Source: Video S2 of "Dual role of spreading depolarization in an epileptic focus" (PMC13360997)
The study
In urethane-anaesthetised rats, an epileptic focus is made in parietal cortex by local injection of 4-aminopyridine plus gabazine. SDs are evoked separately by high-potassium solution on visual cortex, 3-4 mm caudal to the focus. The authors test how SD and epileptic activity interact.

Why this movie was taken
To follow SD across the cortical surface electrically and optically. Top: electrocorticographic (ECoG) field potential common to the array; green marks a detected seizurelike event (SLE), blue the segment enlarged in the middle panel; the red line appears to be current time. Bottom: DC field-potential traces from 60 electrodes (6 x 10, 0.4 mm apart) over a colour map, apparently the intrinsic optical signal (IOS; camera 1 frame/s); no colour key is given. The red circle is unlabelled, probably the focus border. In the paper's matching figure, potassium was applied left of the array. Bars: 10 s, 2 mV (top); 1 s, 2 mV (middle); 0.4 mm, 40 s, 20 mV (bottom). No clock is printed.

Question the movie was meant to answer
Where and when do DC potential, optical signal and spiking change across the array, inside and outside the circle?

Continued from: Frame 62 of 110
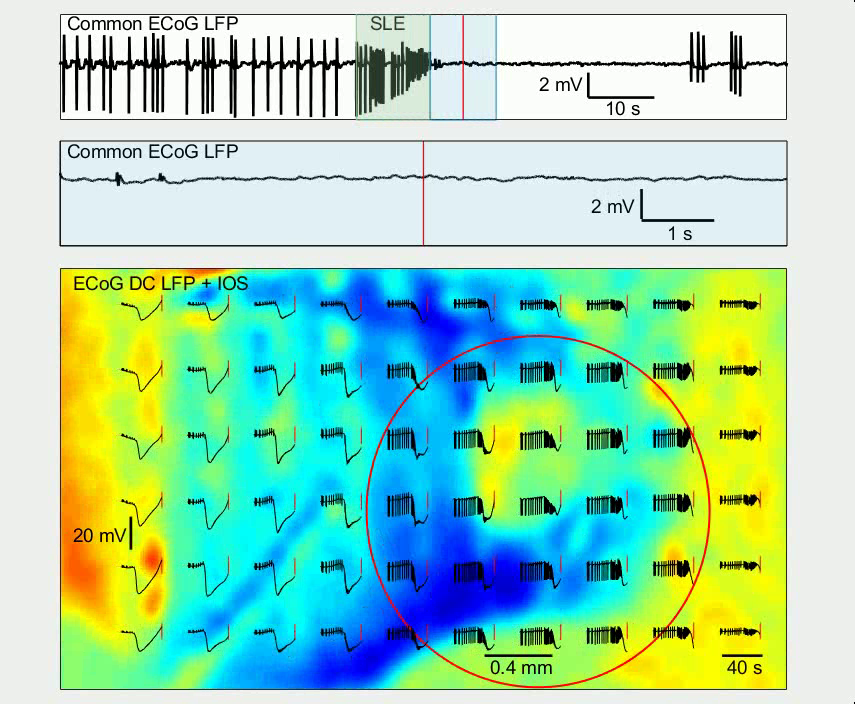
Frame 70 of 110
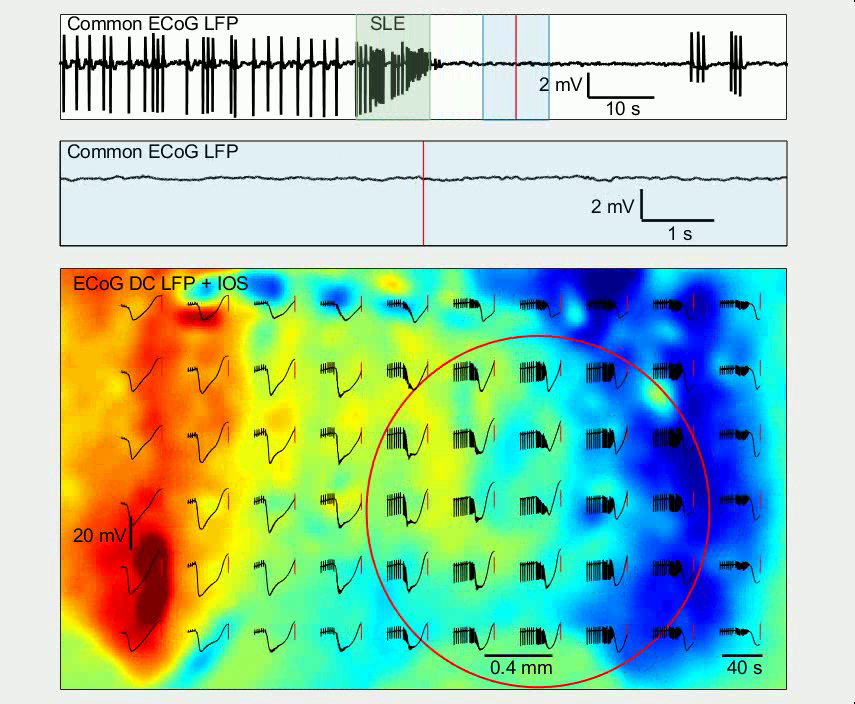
SD has now crossed the whole focus and left it: neurons and glia in the ninth column have depolarized and are climbing back, and the tenth, outside the circle, fell at about 62-64 s and is now at or just past its trough. The front took about 2.6 s per 0.4 mm inside the focus and about 3 s before it, so the drug-treated tissue neither stopped nor slowed it.

Behind it, cells in the sixth to eighth columns recover fast. In the middle rows their DC potential climbs above baseline 9-13 s after the fall, against 20-26 s in the third and fourth columns. Pumps probably restore ion gradients, and Na+/K+-ATPase current could add to the overshoot.

The focus nevertheless remains silent, and the trace shows no discharge for another 27 s or so. Depolarization block therefore cannot account for all the silence; in rat cortex, firing likewise returns only some time after repolarization [PMC13072004]. Adenosine, hyperpolarization or depressed synapses may prolong it.

The main IOS change rejoined beyond the central patch, which never developed it strongly, and now lies around the ninth column. The opposite optical phase strengthens near the potassium side.

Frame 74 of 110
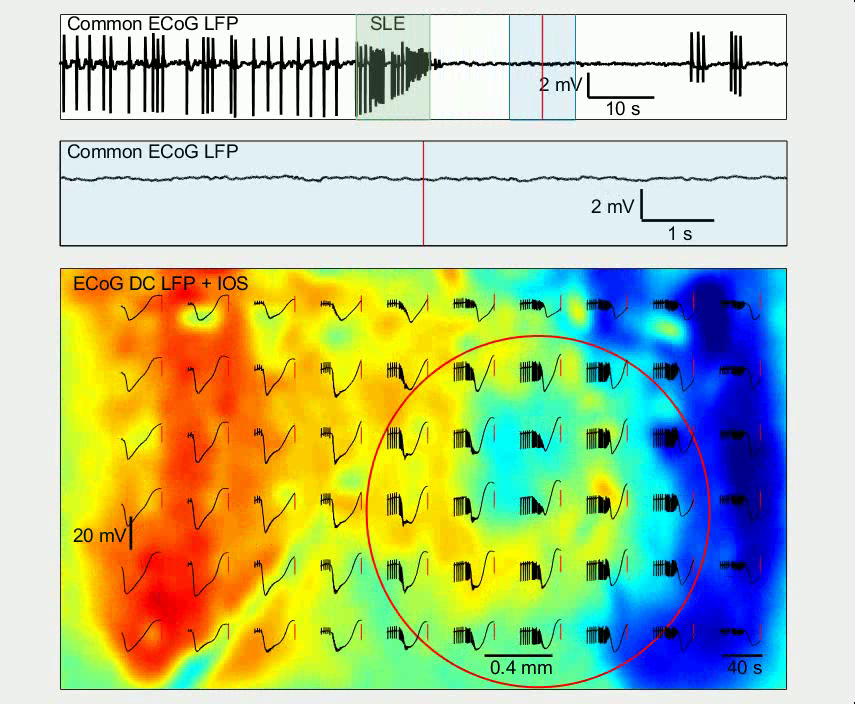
The cortex has moved from depolarization into recovery across the whole array. Neurons and glia in the tenth column are well past their DC trough and climbing, the ninth column has just returned to about baseline in its middle rows, and the eighth has risen some 9 mV above it. In the sixth column the overshoot has reached its crest and is rounding over.

The focus stays silent even though most of its DC potential has recovered, and the plotted trace shows no discharge for another 23 s. That strengthens the case for a lasting block beyond depolarization, such as depressed transmission, adenosine or residual ion imbalance.

The main IOS change has moved on to the tenth column, still behind the DC onset. The opposite phase spreads through the near half of the focus while its strongest patch beside the potassium weakens, which suits a delayed vascular response. The central patch lags in this phase too, so its optical response, probably vascular or swelling-related, seems locally blunted despite a normal DC cycle.

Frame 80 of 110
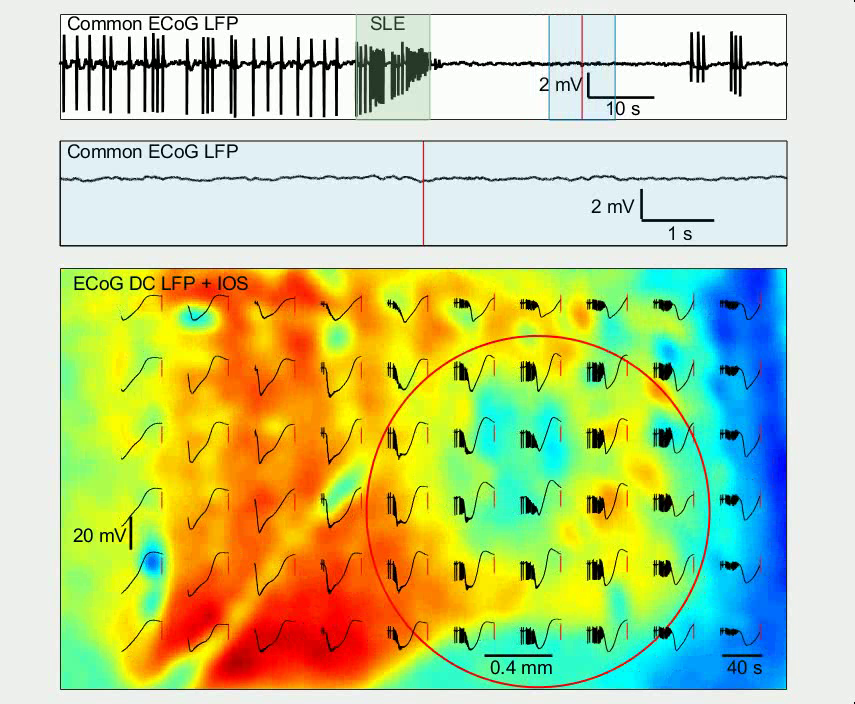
The cortex is now repolarized across nearly the whole array, yet the focal network stays silent. Cells in the ninth column have risen to about 6 mV above baseline, and even the tenth has climbed almost back to it. In the sixth to eighth columns the DC overshoot has passed its crest and is sagging. Pump current easing as potassium and sodium normalize could explain this. Still no discharge appears, and the plotted trace shows about 17 s more quiet, so ion recovery alone evidently does not restore synchronous firing; synaptic depression or adenosine remains a plausible brake.

The main IOS change is fading beyond the focus. The opposite phase has shifted from the first two columns to the third and fourth, while tissue nearest the potassium returns toward neutral. It peaks there about 33-36 s after the local DC fall, which supports a delayed vascular response following SD's path; in other work, flow rises as tissue repolarizes [PMC6734429]. The central patch shrinks but stays blunted.

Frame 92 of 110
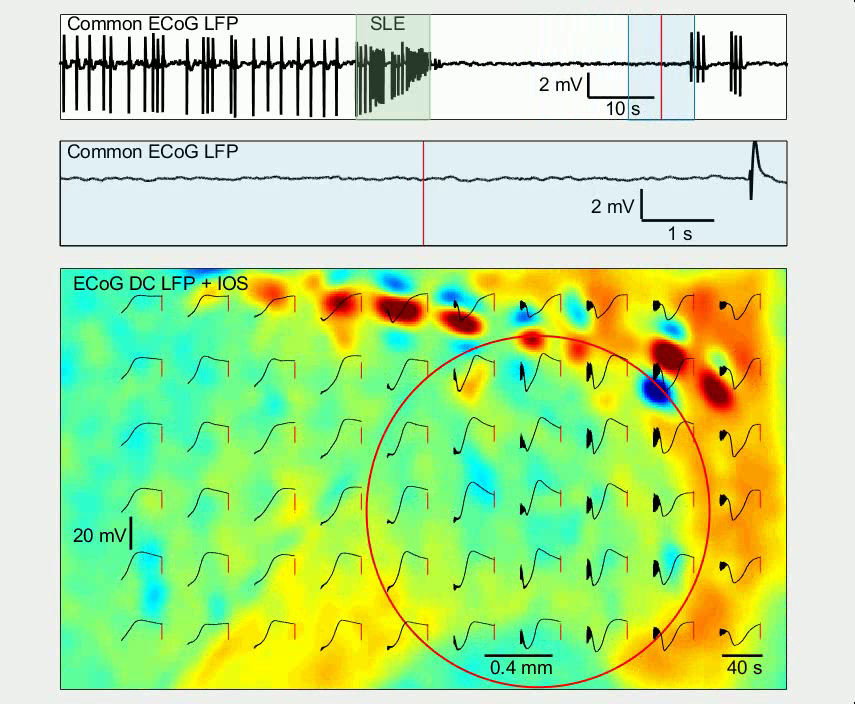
The focus is electrically recovered but still silent, now about 34 s after its last small discharges. Neurons and glia have completed the DC cycle: the tenth column is now about 4-5 mV above baseline, and the overshoots in the eighth and ninth have crested and are sagging, as in the sixth and seventh, which are down to about 3 mV. This suits pump current easing as ion gradients normalize. The trace plots the next discharge about 4.5 s ahead, so whatever holds the network off, perhaps depressed transmission or adenosine, is probably wearing away.

The opposite optical phase has left most of the potassium side and focus, apart from a fading patch beside the focus's lower near edge, and now lies around the tenth column. It was weak in the focus and strengthens beyond it, supporting a locally blunted vascular response.

The paired spots along the arc make a larger and slower swing than before SD, building over about 8 s. A vessel may be shifting or changing calibre after SD, although brain movement remains possible.

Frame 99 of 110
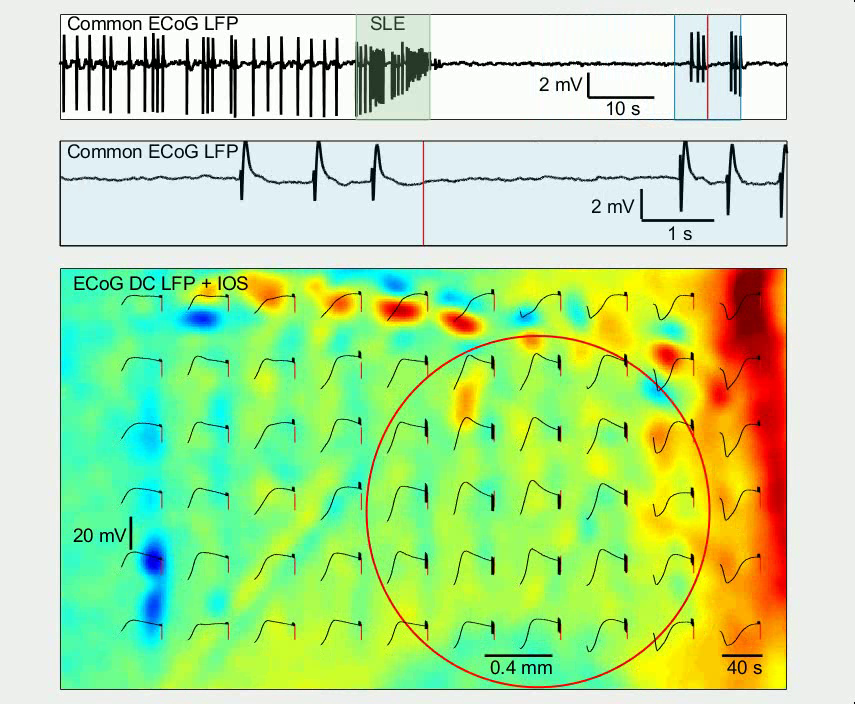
The focal network is firing again, after about 38 s of silence. Its neurons discharged three times, with gaps of about 1.0 and 0.8 s, and the trace plots the next group more than 4 s after the third. That resembles the groups and long pauses before SD, so the drug-made interictal pattern survived, and its return follows DC recovery by many seconds, as expected if a slower brake on synchrony, perhaps depressed transmission or adenosine, has eased. Spikes again reach most electrodes but are largest inside the circle.

Recovery is partial: in the common trace the positive phase is back to full size, while the negative phase is only about 30% of its earlier size and is larger in the next plotted group. The electrode traces show where: spikes in the near and central focus are already large again, whereas in the ninth column, the last part of the focus that SD crossed, the negative phase is still small. Probably the far sites have not yet been recruited back.

The opposite optical phase strengthens at the far edge, completing its delayed passage, while the focus is near neutral. The arc's paired spots grew only briefly and now fade, so a lasting vessel change there looks less likely.

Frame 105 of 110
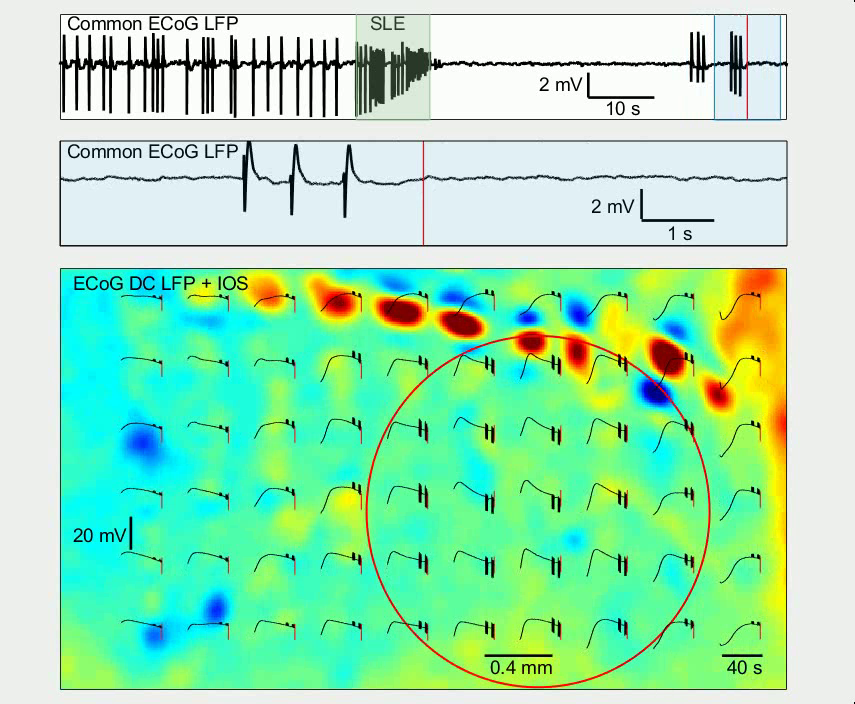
The focal network is rebuilding its interictal pattern. After about 4.2 s of quiet its neurons fired a second group of three, with gaps near 0.65 and 0.75 s, shorter than in the first group and close to the triplets before SD. The negative phase has grown to roughly 55% of its earlier size and holds steady across the group. More pyramidal cells or sites are probably being recruited as synapses recover, and each discharge does not visibly tire the network. The pause continues, and the plotted trace shows at least 5 s more quiet, so recovery from each group still seems slow.

The DC overshoot keeps sagging across the focus, to within about 2 mV of baseline at its centre, consistent with ion gradients and pump current settling. The delayed optical phase weakens at the far edge, and the potassium side drifts weakly back toward the first optical sign, perhaps a late vascular phase.

The arc's paired spots strengthen again, about 10-12 s after their last peak and much the rhythm they kept before SD. Their growth began before this group, so its discharges did not start it; slow vessel pulsation or brain displacement fits better than a lasting change.

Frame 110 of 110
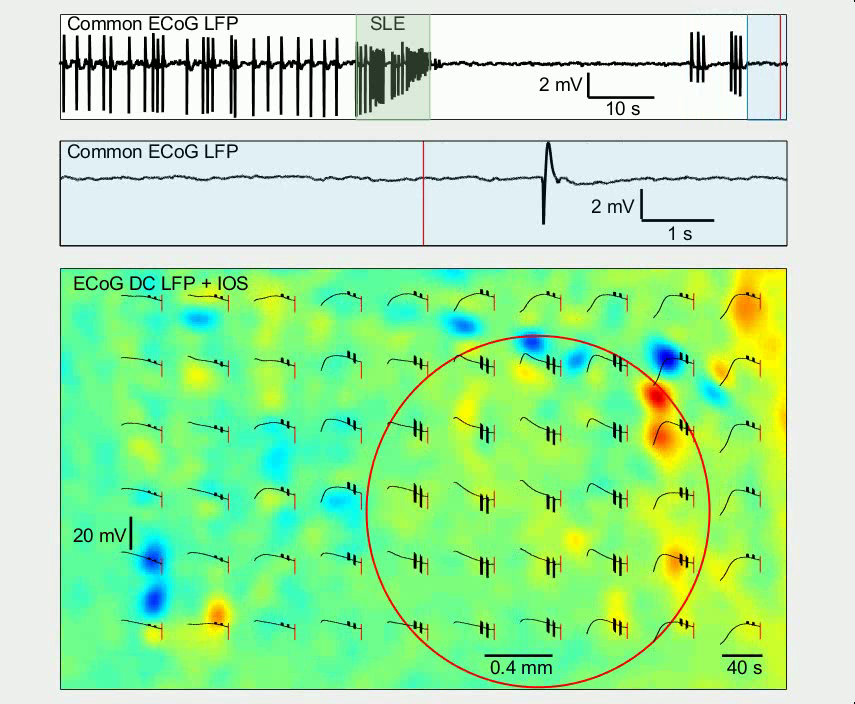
The focal network stays quiet throughout these 5 s, now about 6 s after its last discharge. The plotted trace places the next one about 1.7 s ahead, making a pause of nearly 8 s, longer than the 4.2 s between the first two groups and the 2.8-3.6 s after pairs and groups before SD. Recovery is therefore uneven: that next discharge is single, but its negative phase is about 75% of its earlier size. Probably more cells can now join each volley while starting one remains hard, as expected if some depression of transmission or excitability lingers.

Neurons and glia remain repolarized. The DC overshoot has almost gone at the centre of the focus, while the tenth column, which recovered last, is still a few mV above baseline, consistent with ion gradients and pump current settling in the order SD passed.

The arc's paired spots faded and reversed sign during this silence, continuing their slow cycle, so vessel pulsation or brain movement looks likelier than a lasting vessel change. The potassium side also returned towards neutral, weakening my suggestion of a late vascular phase; the delayed phase at the far edge is nearly spent.

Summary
In the drug-treated focus, disinhibited pyramidal networks fired synchronous interictal discharges, singly or in groups, for about 43 s. SD, a travelling mass depolarization of neurons and glia, entered from the potassium side at about 35 s and advanced roughly 0.4 mm every 3 s (about 8 mm/min). As it reached the focus edge, a seizurelike event ran from about 45 to 56 s, beginning while the focal DC baseline was still flat. Potassium and glutamate spilling ahead of the front may have triggered it. SD crossed the circle at about 48-60 s. Spikes vanished electrode by electrode behind the front but stayed nearly full-sized ahead of it, so the common spike shrank mainly because fewer cells could be recruited.

After two last small discharges, the network fell silent from about 57 to 95 s. SD depolarized the far column at about 62-64 s. Most focal DC potential had recovered by about 61-75 s, so depolarization block cannot explain the whole silence; depressed transmission or adenosine might. Groups of discharges then returned, with smaller negative phases and uneven pauses.

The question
Largely yes, with the DC sequence clearest. DC fell column by column: outside the circle first (frames 35-47), inside it from about frame 48 to 61, then beyond it (frames 62-66). The focus neither stopped nor slowed the front. The main optical change trailed by about 6 s, or two electrodes, and an opposite phase peaked about 25-35 s after the DC fall (frames 70-97); both were weak in a central focal patch. Spiking, largest inside the circle, intensified in frames 46-57, stopped after frame 58 and returned at frames 96-97.

The electrode traces are too compressed to follow individual seizure discharges, the optical map lacks a key, its first ten frames repeat the next ten, and one event cannot prove that SD started or ended the seizure. In mice, potassium-evoked SD entering a 4-aminopyridine focus extinguished its epileptiform activity, for longer than seen here [PMC8044138].

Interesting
1. The centre of the focus recovered from SD faster (about 9-14 s from half-fall to baseline) than tissue on the potassium side (about 19-26 s), then overshot by about 10 mV. The far column, outside the focus, took 17-19 s. Strong pump activation could do this, though nearness to the potassium source could prolong depolarization there. The timing is fairly sure, the cause is not. Test: potassium-selective electrodes, SD from the opposite side, and SD without the drugs.

2. The central focus had a normal DC cycle but weak optical phases. Seizure-driven blood flow, altered swelling or injection injury could explain this. The pattern is clear in this one event; the cause is a guess. Test: multiwavelength imaging with laser speckle, and a vehicle injection.

3. When firing returned, the positive phase was full-sized while the negative phase was about 30%, then 55%, later 75%. The near and central focus recovered first and the far edge, crossed last by SD, lagged, so sites probably recover in the order SD passed; layers may differ too. Moderately sure. Test: laminar probes with current-source analysis, evoked responses, and adenosine A1 blockade.

